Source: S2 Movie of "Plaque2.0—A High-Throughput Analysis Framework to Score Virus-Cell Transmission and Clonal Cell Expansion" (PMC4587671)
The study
The authors built software that measures fluorescent foci of infected cells (plaques) in low-magnification images, and tested it with several viruses.

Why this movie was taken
To compare two vaccinia virus strains in two kinds of medium. Monkey kidney BSC40 cell monolayers in 96-well plates carry GFP-expressing virus; GFP, from a viral early/late promoter, reports infection. Columns: no infection, VACV-WR, VACV-IHD-J. Rows: semi-solid (gelled) medium above, liquid medium below. Each panel is a well, stitched from four fields taken by widefield fluorescence (4x objective according to the general methods). Colour codes GFP intensity, violet (min) to red (max). Insets enlarge the small boxed areas (x4). The printed clock runs from 2.5 to 50.0 h post infection, 96 frames, so about 0.5 h apart if evenly spaced. Scale bar 1000 µm.

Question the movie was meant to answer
How does the GFP signal change over time and across the well for each strain, and does the medium matter?

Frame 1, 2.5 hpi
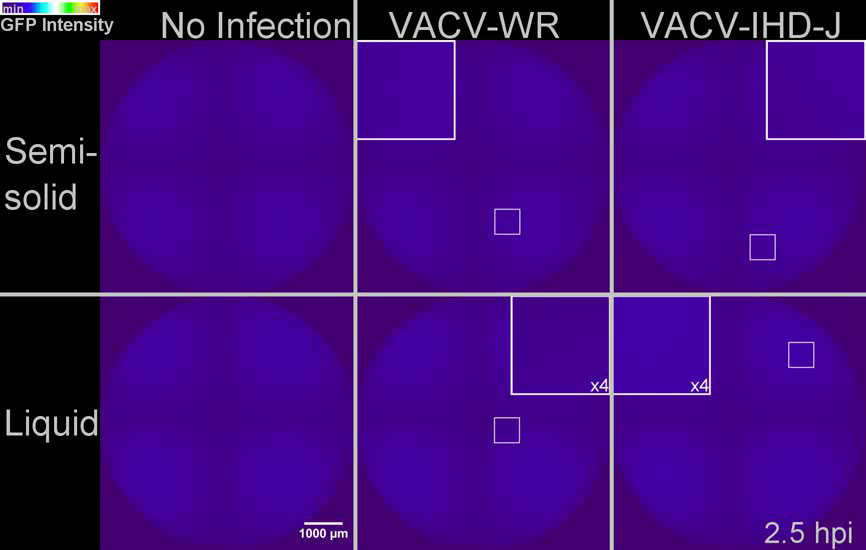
Each well holds a monolayer of BSC40 cells, and in the infected wells a small number of them have presumably taken up GFP-expressing vaccinia. From other work, the virus replicates entirely in the cytoplasm: the incoming core carries its own RNA polymerase and transcribes early genes at once, then DNA replication in viral factories opens late transcription. An early/late promoter should therefore give GFP that appears early and builds strongly, so GFP marks cells expressing viral genes, not free virions. Progeny spread in two main ways. Wrapped virions held on the cell surface are pushed into neighbours on actin tails, while released enveloped virions travel through the fluid. IHD-J is known to release far more of these than WR, largely through a change in the envelope protein A34. Gelled medium should restrict that long-range route, whereas liquid lets currents carry virus, so strain and medium together test how infection travels.

At 2.5 hpi no infected cell is detectable: the infected wells and their insets match the uninfected controls, with only a smooth background shaded by the four-field illumination. Entry and early transcription are probably under way, but too little mature GFP has accumulated to show at this magnification.

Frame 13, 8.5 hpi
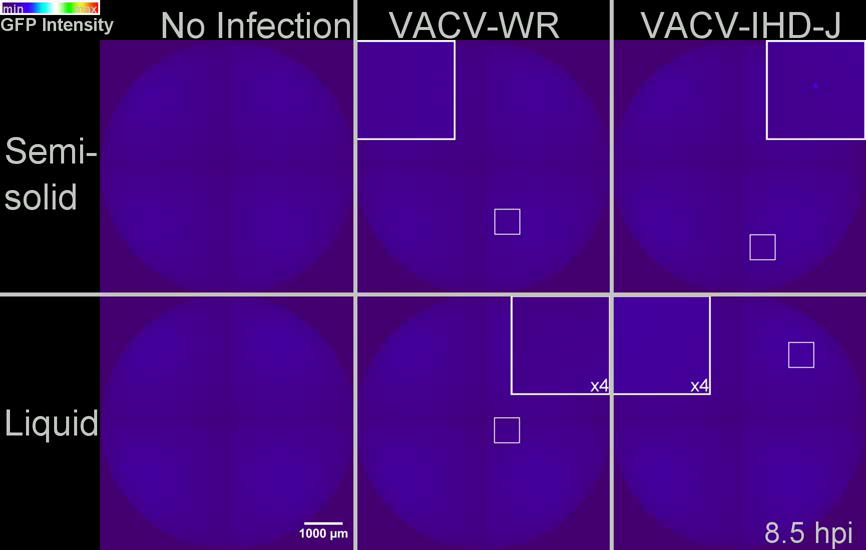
A first infected cell has probably made enough GFP to rise above background: in the IHD-J well under semi-solid medium, the inset at 8.5 hpi holds one faint point, about the size of a single cell, which was barely discernible at 7.5 to 8.0 hpi. It is still near the bottom of the intensity scale, so later frames must confirm it by brightening or spreading near the same place.

The delay fits a reporter that accumulates slowly at first. In other work, vaccinia DNA replication starts a few hours after entry and multiplies the templates for late transcription, and GFP also needs time to fold and mature. WR typically makes its first new virions by 5–6 h (PMC3709573), so a cell this visible may already be producing virus, but nothing here shows transfer to a neighbour.

The other infected wells still match the uninfected controls. One cell cannot separate the strains or media, since cells differ in when they were entered and how fast they express viral genes.

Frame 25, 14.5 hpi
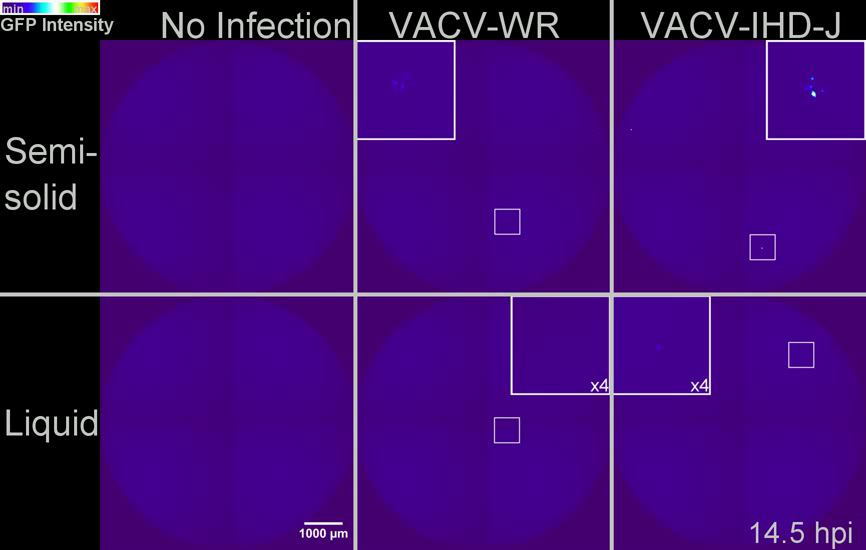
The first infected cell is now confirmed, and its infection has probably reached its neighbours. In the IHD-J well under gel, the 8.5 hpi point stays faint until about 11.5 hpi, then brightens steeply, as expected if replicated genomes are now driving late transcription. Over the same hours the bright signal shifts by about 50 µm, so the cell may be moving or contracting; vaccinia is known to provoke both (PMC10249495, PMC5425256). By 14.5 hpi several dimmer points lie within roughly 100 µm of it, a few cell diameters. Being dimmer and later, they fit secondary infections still early in expression, though slow co-infected cells remain possible. A separate cell near the well edge also lights up, probably an independent founder.

WR under gel behaves differently: one barely detectable spot from about 12.5 hpi is joined by a loose group of faint cells between 13.5 and 14.5 hpi, with no bright founder. Perhaps virus spread locally before the founder's GFP became detectable. The companion transmitted-light movie of this well fits that, because a patch of cells there already looks disturbed by about 12 hpi.

In liquid, the IHD-J inset gains one faint cell and the WR inset none. These staggered starts do not yet show a medium effect.

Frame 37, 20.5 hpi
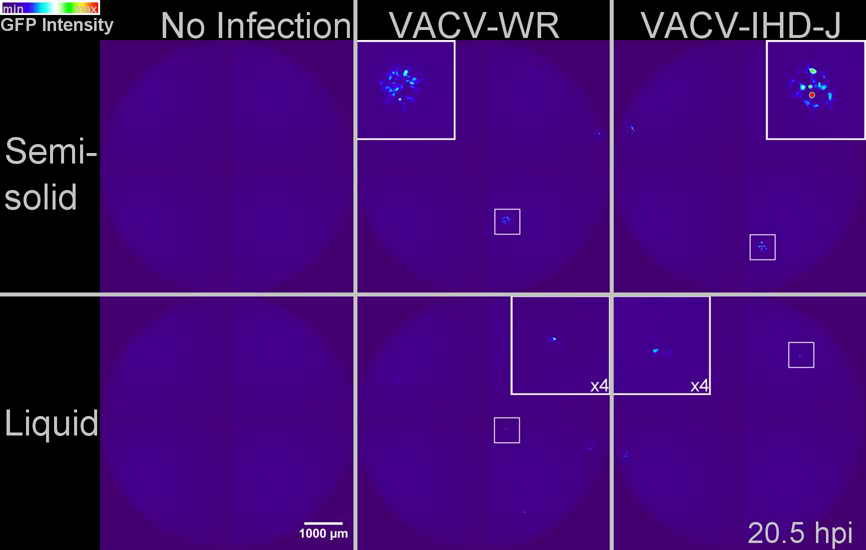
Under gel, both strains now grow compact plaques in which already infected cells make more GFP while newly visible cells join at the margin. Each boxed focus has reached roughly 250–300 µm across. In the WR focus many cells brighten together and no single founder dominates, which supports early spread before the reporter became detectable. In the IHD-J focus the founder stays brightest and nears the top of the scale by about 17.5 hpi, while its neighbours catch up. Its rounded outline may be an early cytopathic effect. Tight growth around each focus fits local transfer, probably on actin tails. GFP probably trails the true infection front: in the companion transmitted-light movie of the WR gel well, altered cells extend a few cell widths beyond the GFP margin, though pulling by infected cells could also distort that rim.

In liquid, the WR inset gains its first faint cell at about 17 hpi, and the IHD-J cell brightens with a faint neighbour beside it. Other faint foci appear elsewhere in the infected wells. They are probably late-detected founders, though long-range seeding cannot be excluded. The liquid foci lag, but no directional spread separates the media yet.

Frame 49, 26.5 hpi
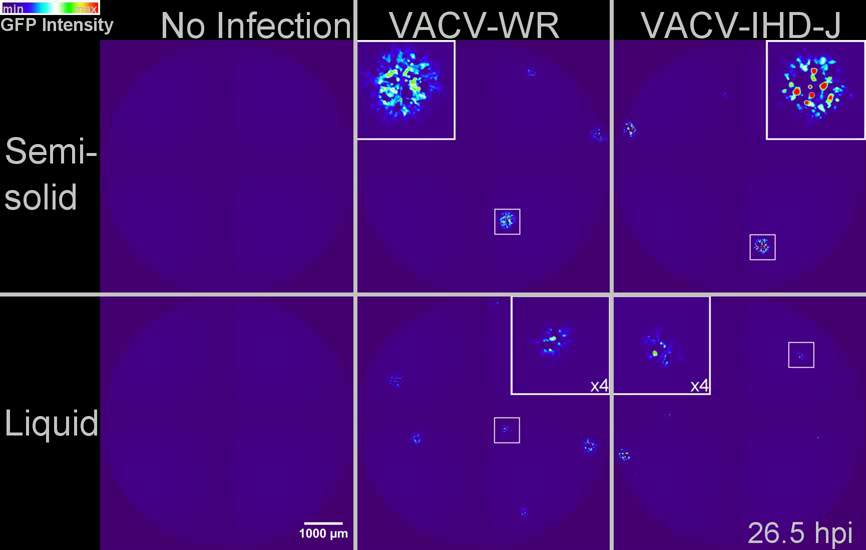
Infection is now advancing cell by cell in all four infected wells. The boxed plaques under gel widened from about 250–300 to roughly 420–480 µm for IHD-J and 470–530 µm for WR, adding about 15 and 20 µm per hour in radius, or about one cell every one and a half to two hours. That is faster than a full cycle per cell would allow (first virions take several hours) and close to the one cell per 1.2 h reported for WR (PMC3709573). In other work, vaccinia achieves this because newly infected cells quickly display A33 and A36, which make arriving virions ride actin tails onward to uninfected cells. That could be happening here, but GFP cannot show it.

In the IHD-J plaque several cells beside the founder now reach the top of the scale, while WR cells brighten more evenly; one focus per strain cannot establish a strain difference.

In liquid, both boxed foci become small clusters, and some unboxed foci are larger, so the boxed lag mainly reflects late starts. Further faint foci appear, mostly in WR, but they are scattered, without the directional trails expected from virus carried by fluid.

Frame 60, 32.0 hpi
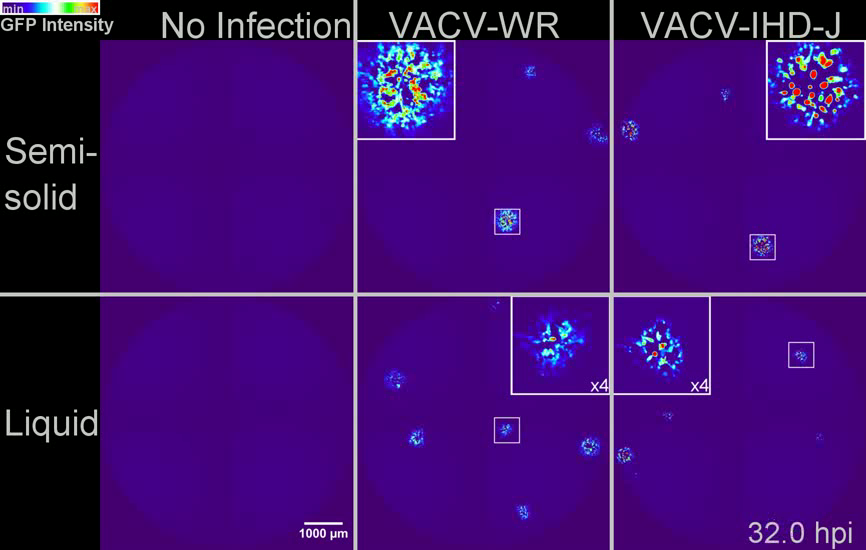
Plaques in all four infected wells keep widening as infection passes outward, while cells infected earlier accumulate more GFP. The boxed gel plaques reach roughly 550–650 µm across and the younger liquid ones about 350–450 µm. Depending on the focus, each gains roughly 10–19 µm per hour in radius, and the liquid plaques are not slower than the gel ones. This suggests that local spread depends little on the medium, as expected if virus passes directly between neighbours.

The brightest cells lie inside the plaques and the dimmest at the margin, a gradient of infection age. More IHD-J cells under gel saturate the scale, as compact bodies separated by dark gaps, probably cells rounding and retracting. In WR, central cells reach the top only from about 30 hpi.

Several late foci become clusters in both IHD-J wells. In IHD-J liquid, a faint point appears from about 28 hpi nearly 0.5 mm from the centre of the edge plaque: possibly a first seeded satellite, but one point is not a trail.

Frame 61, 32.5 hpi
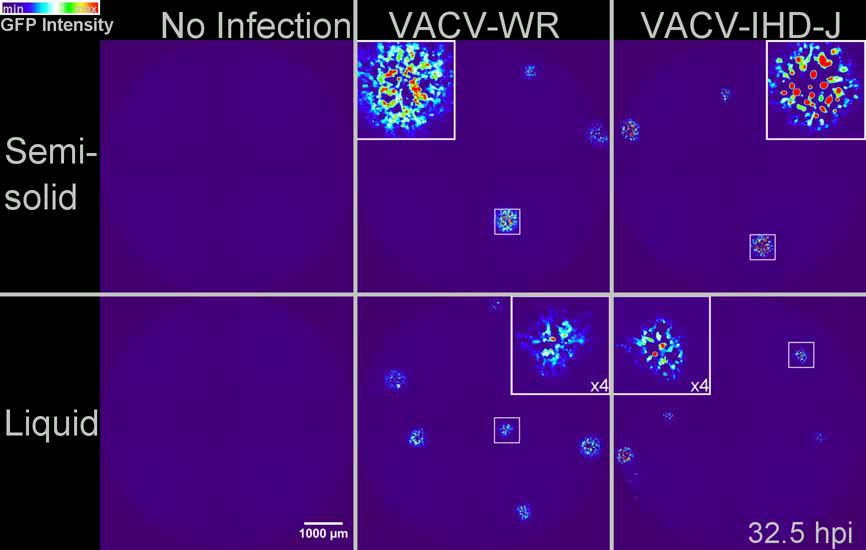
Half an hour is short compared with the infection cycle, so the boxed plaques barely widen. Their cells mainly keep accumulating GFP: under gel, slightly more cells reach the top of the scale in both strains, while the margins stay dim with recently infected cells. The uninfected monolayers remain dark.

The more informative change is in IHD-J under liquid. Beside the edge plaque, the faint point seen at 32.0 hpi persists, and one or two more very faint signals seem to lie farther along the same side, roughly 0.6–1 mm from the plaque centre. The video compression refreshes the whole picture at this frame, so these faint cells may have emerged some time earlier. The distance is too great for transfer between touching neighbours, so they were probably seeded by released virions drifting in the fluid, and must have been infected hours before their GFP became visible. This strengthens the satellite reading and hints at a direction. The signals are close to background, so independent late founders remain possible. WR in liquid shows no comparable one-sided scatter.

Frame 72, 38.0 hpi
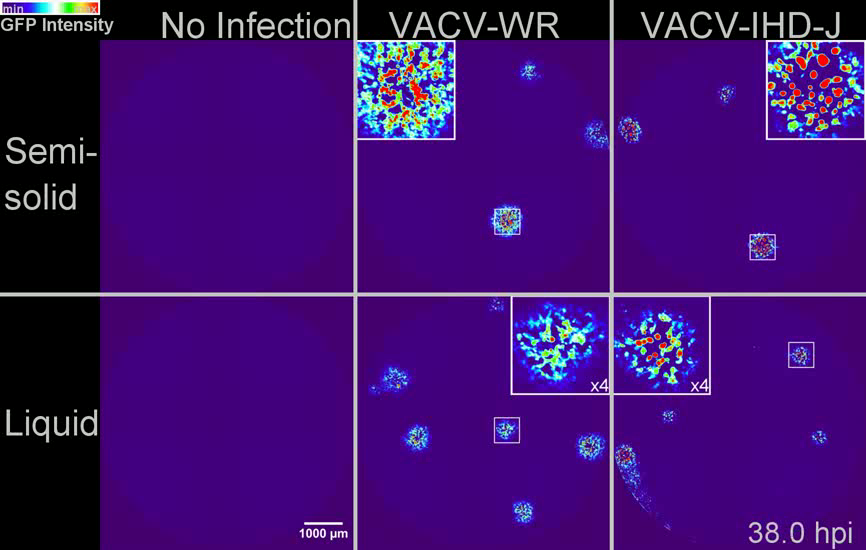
Released virus is now clearly spreading through the fluid in the IHD-J liquid well. Between about 34 and 38 hpi, the faint signals beside the edge plaque fill into a one-sided comet of infected cells, curving along the well margin for roughly 2 mm. That supports the seeding suspected earlier: cell-to-cell spread at 10–20 µm per hour would need days to get there. Infected cells are dense near the plaque and sparse toward the tip, fitting virions carried and diluted by a current, probably convection, the usual explanation for such comets (PMC3605287). Because GFP lags entry, seeding must have happened hours earlier.

The other IHD-J liquid plaques remain compact apart from possible faint points about 1 mm from the boxed one, so source age or local flow probably matters. In WR liquid, a single separate cell becomes visible from about 35 hpi roughly 0.7 mm from the centre of one plaque, and by 38 hpi faint neighbours are joining it across the gap. It may have been seeded by released WR virus, or be a late founder.

Under gel, both strains keep rounded plaques; the boxed ones outgrow their insets, and older cells gain GFP. This supports gel blocking long-range transport while leaving neighbour transfer intact.

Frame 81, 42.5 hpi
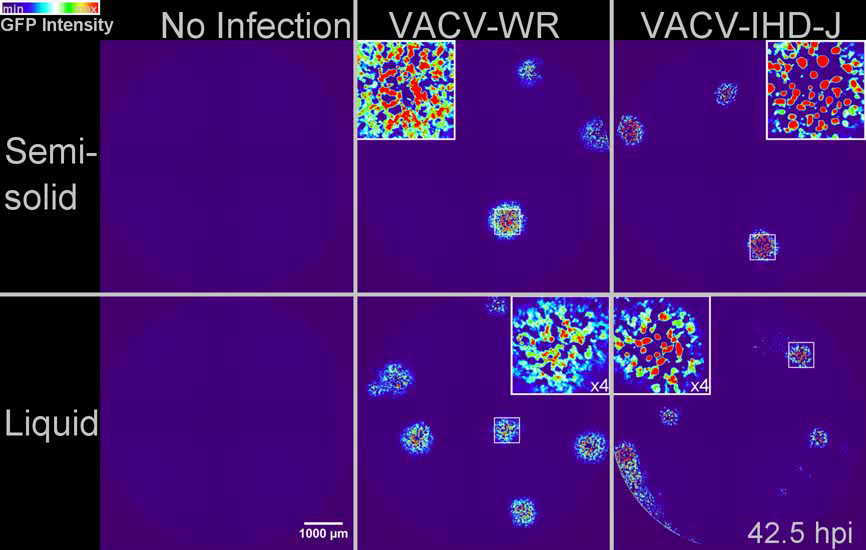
Virus release into the fluid is no longer peculiar to the edge plaque: infected cells now lie beyond three of the four IHD-J plaques in liquid. Late in this interval, a faint scatter emerges on one side of the boxed plaque, roughly 0.5–1 mm away. From about 40 hpi, sparser points appear 1–2 mm from the plaque opposite the comet. This supports source age as one reason for their delay: enough virions had to be released, land and drive detectable GFP. The smallest plaque still shows none. The scatters point in different directions, so the fluid probably follows local currents rather than one uniform drift.

The comet's cells brighten and its gaps fill as its tip nears 3 mm, probably through continued seeding plus transfer between neighbours. The well wall bounds it; the thin arc there is probably scattered light.

The separate WR focus in liquid grows into a cluster and joins the neighbouring plaque by about 41 hpi, making a short lobe, with both probably infecting the cells between them. Under gel, both strains' plaques stay compact and keep widening, while older cells accumulate GFP, most strikingly in IHD-J.

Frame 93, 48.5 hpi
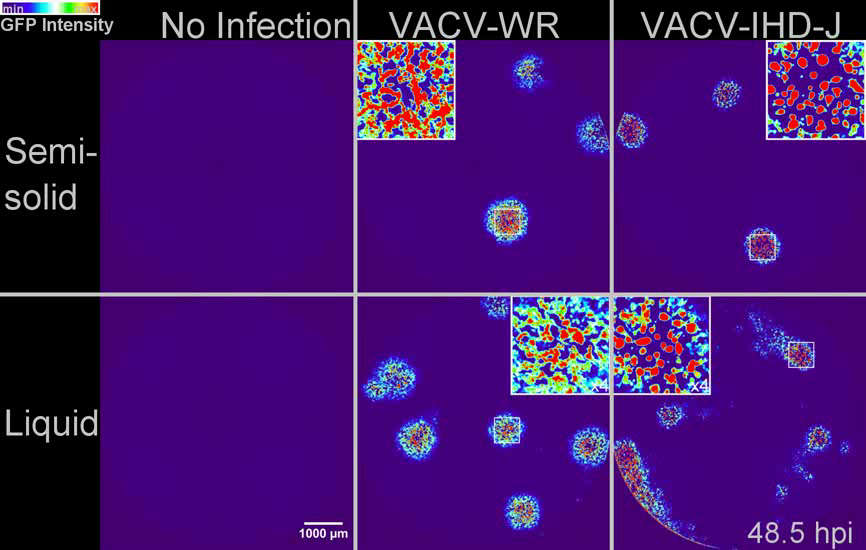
Released IHD-J virus is now probably founding new infections around every plaque clearly visible in the liquid well. The scatter beside the boxed plaque fills into a second comet reaching about 1.5 mm. The smallest plaque, silent until now, gains faint satellites roughly 1 mm away from about 45.5–46.5 hpi. Its late turn again fits source age. Beside the plaque opposite the first comet, earlier points have become small clusters, so seeded cells are probably now infecting their own neighbours. These satellites lie on more than one side, so local flow may vary or some may come from another plaque. The first comet brightens and densifies.

Under gel, IHD-J cells are at least as bright, yet no satellites appear, so the medium, rather than weak infection, probably limits their range. There both strains' boxed plaques still widen at roughly 13–17 µm per hour in radius, and more WR cells saturate. In liquid, WR plaques mostly stay compact: the lobe and its parent thicken, while a few faint outlying points, including a small group about 0.8 mm from the centre of another plaque, suggest at most limited release.

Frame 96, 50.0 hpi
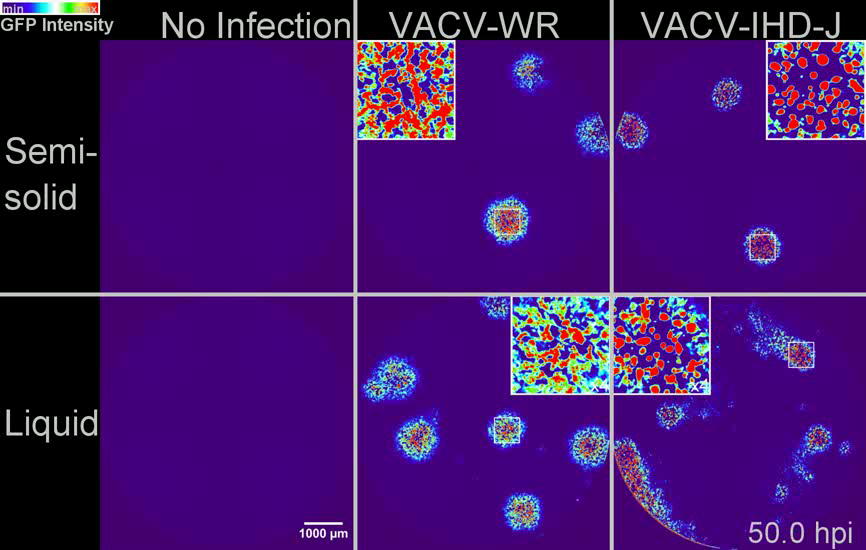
Over these last 90 minutes the infection continues along the same two routes, without a new phase. In IHD-J under liquid, cells seeded by released virus make more GFP and newly detectable neighbours join them. The comet beside the boxed plaque thickens, the clusters trailing from the plaque opposite the first comet almost link up with it, and faint satellites beside the smallest plaque multiply slightly. Seeding and neighbour transfer probably both fill these gaps, since GFP cannot tell them apart.

Under gel, IHD-J plaques stay compact. Their already saturated inner cells barely change, though the clipped intensity scale could hide further GFP gain, while more WR cells reach the top. WR in liquid still has only a few faint outliers.

Medium therefore mainly sets how far infection travels, most visibly for IHD-J. Local widening hardly depends on it: since 32 hpi plaques have gained roughly 17–21 µm per hour in radius for WR and 13–18 for IHD-J, in either medium. This fits IHD-J's known greater virion release, but the movie shows one well per condition, and neither virions nor flow directly.

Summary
Vaccinia turns BSC40 cells into sources of new virus, which reaches adjacent cells by local transfer and distant ones through fluid. GFP reports viral gene expression in the cells, not virions. No infected cell was detectable at 2.5 hpi. A first faint cell was clear by 8.5 hpi (IHD-J, gel), and others became visible over many hours. By 20.5 hpi compact foci had formed under gel. By 32 hpi all four infected wells held widening plaques, with the brightest cells mostly inside and recently infected, dimmer cells at the margin. In IHD-J liquid, faint distant cells seen from about 28 to 32.5 hpi filled into a comet by 38 hpi, nearing 3 mm at 42.5 hpi. Other plaques in that well later gained satellites or tails. Gel plaques stayed compact to 50 hpi, and uninfected wells stayed dark. Actin-tail transfer probably drives local growth, and released virions carried by currents probably found the satellites; neither is directly visible.

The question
For both strains, GFP begins in scattered cells, intensifies in older cells and spreads outward as plaques. Medium matters strongly for IHD-J: under gel its plaques stay rounded (32, 42.5 and 50 hpi), whereas in liquid infection spreads in comets and satellites (42.5 and 50 hpi). WR remains mostly compact in either medium; in liquid one separate focus merges with a plaque as a short lobe, and a few faint outliers appear. Local widening is similar in gel and liquid (from 32 to 50 hpi about 17–21 µm per hour in radius for WR, 13–18 for IHD-J). The movie answers clearly for the spatial pattern in these wells, but only partly for a general strain or medium effect: there is one well per condition, founders start at different times, and the clipped scale hides late GFP differences.

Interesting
1. The two boxed gel plaques were about equal at 20.5 hpi (0.25–0.3 mm), but WR then widened faster and ended larger (about 1.3 versus 1.0 mm); other WR plaques also tended to widen slightly faster, in both media. IHD-J may trade local transfer for release. Low confidence: experimental gel plaques cited in a related study were nearly equal (1,098 versus 1,047 µm at 50 h, PMC4863613). Measure many plaques aligned by onset, and exchange A34 alleles.

2. Saturated IHD-J cells form separate compact bodies, while WR cells form a connected network. The companion transmitted-light movie shows clear gaps between rounded IHD-J cells under gel, and few cells in the plaques are visibly stained by propidium iodide, so rounding and retraction look likelier than widespread death. GFP could mask some stain, and fusion or extension of WR cells is untested. Test with higher-magnification membrane and actin imaging and separate viability channels.

3. The IHD-J edge plaque in liquid filled a comet about 7 h before the boxed plaque did, although it became visible in the full well only about 1 h earlier and the two were of similar size at 32 hpi. Source age therefore cannot be the whole explanation; flow near the wall may help. Moderate confidence. Track fluorescent beads, suppress thermal gradients, tilt or rock plates, and add antibody that neutralises released enveloped virions.

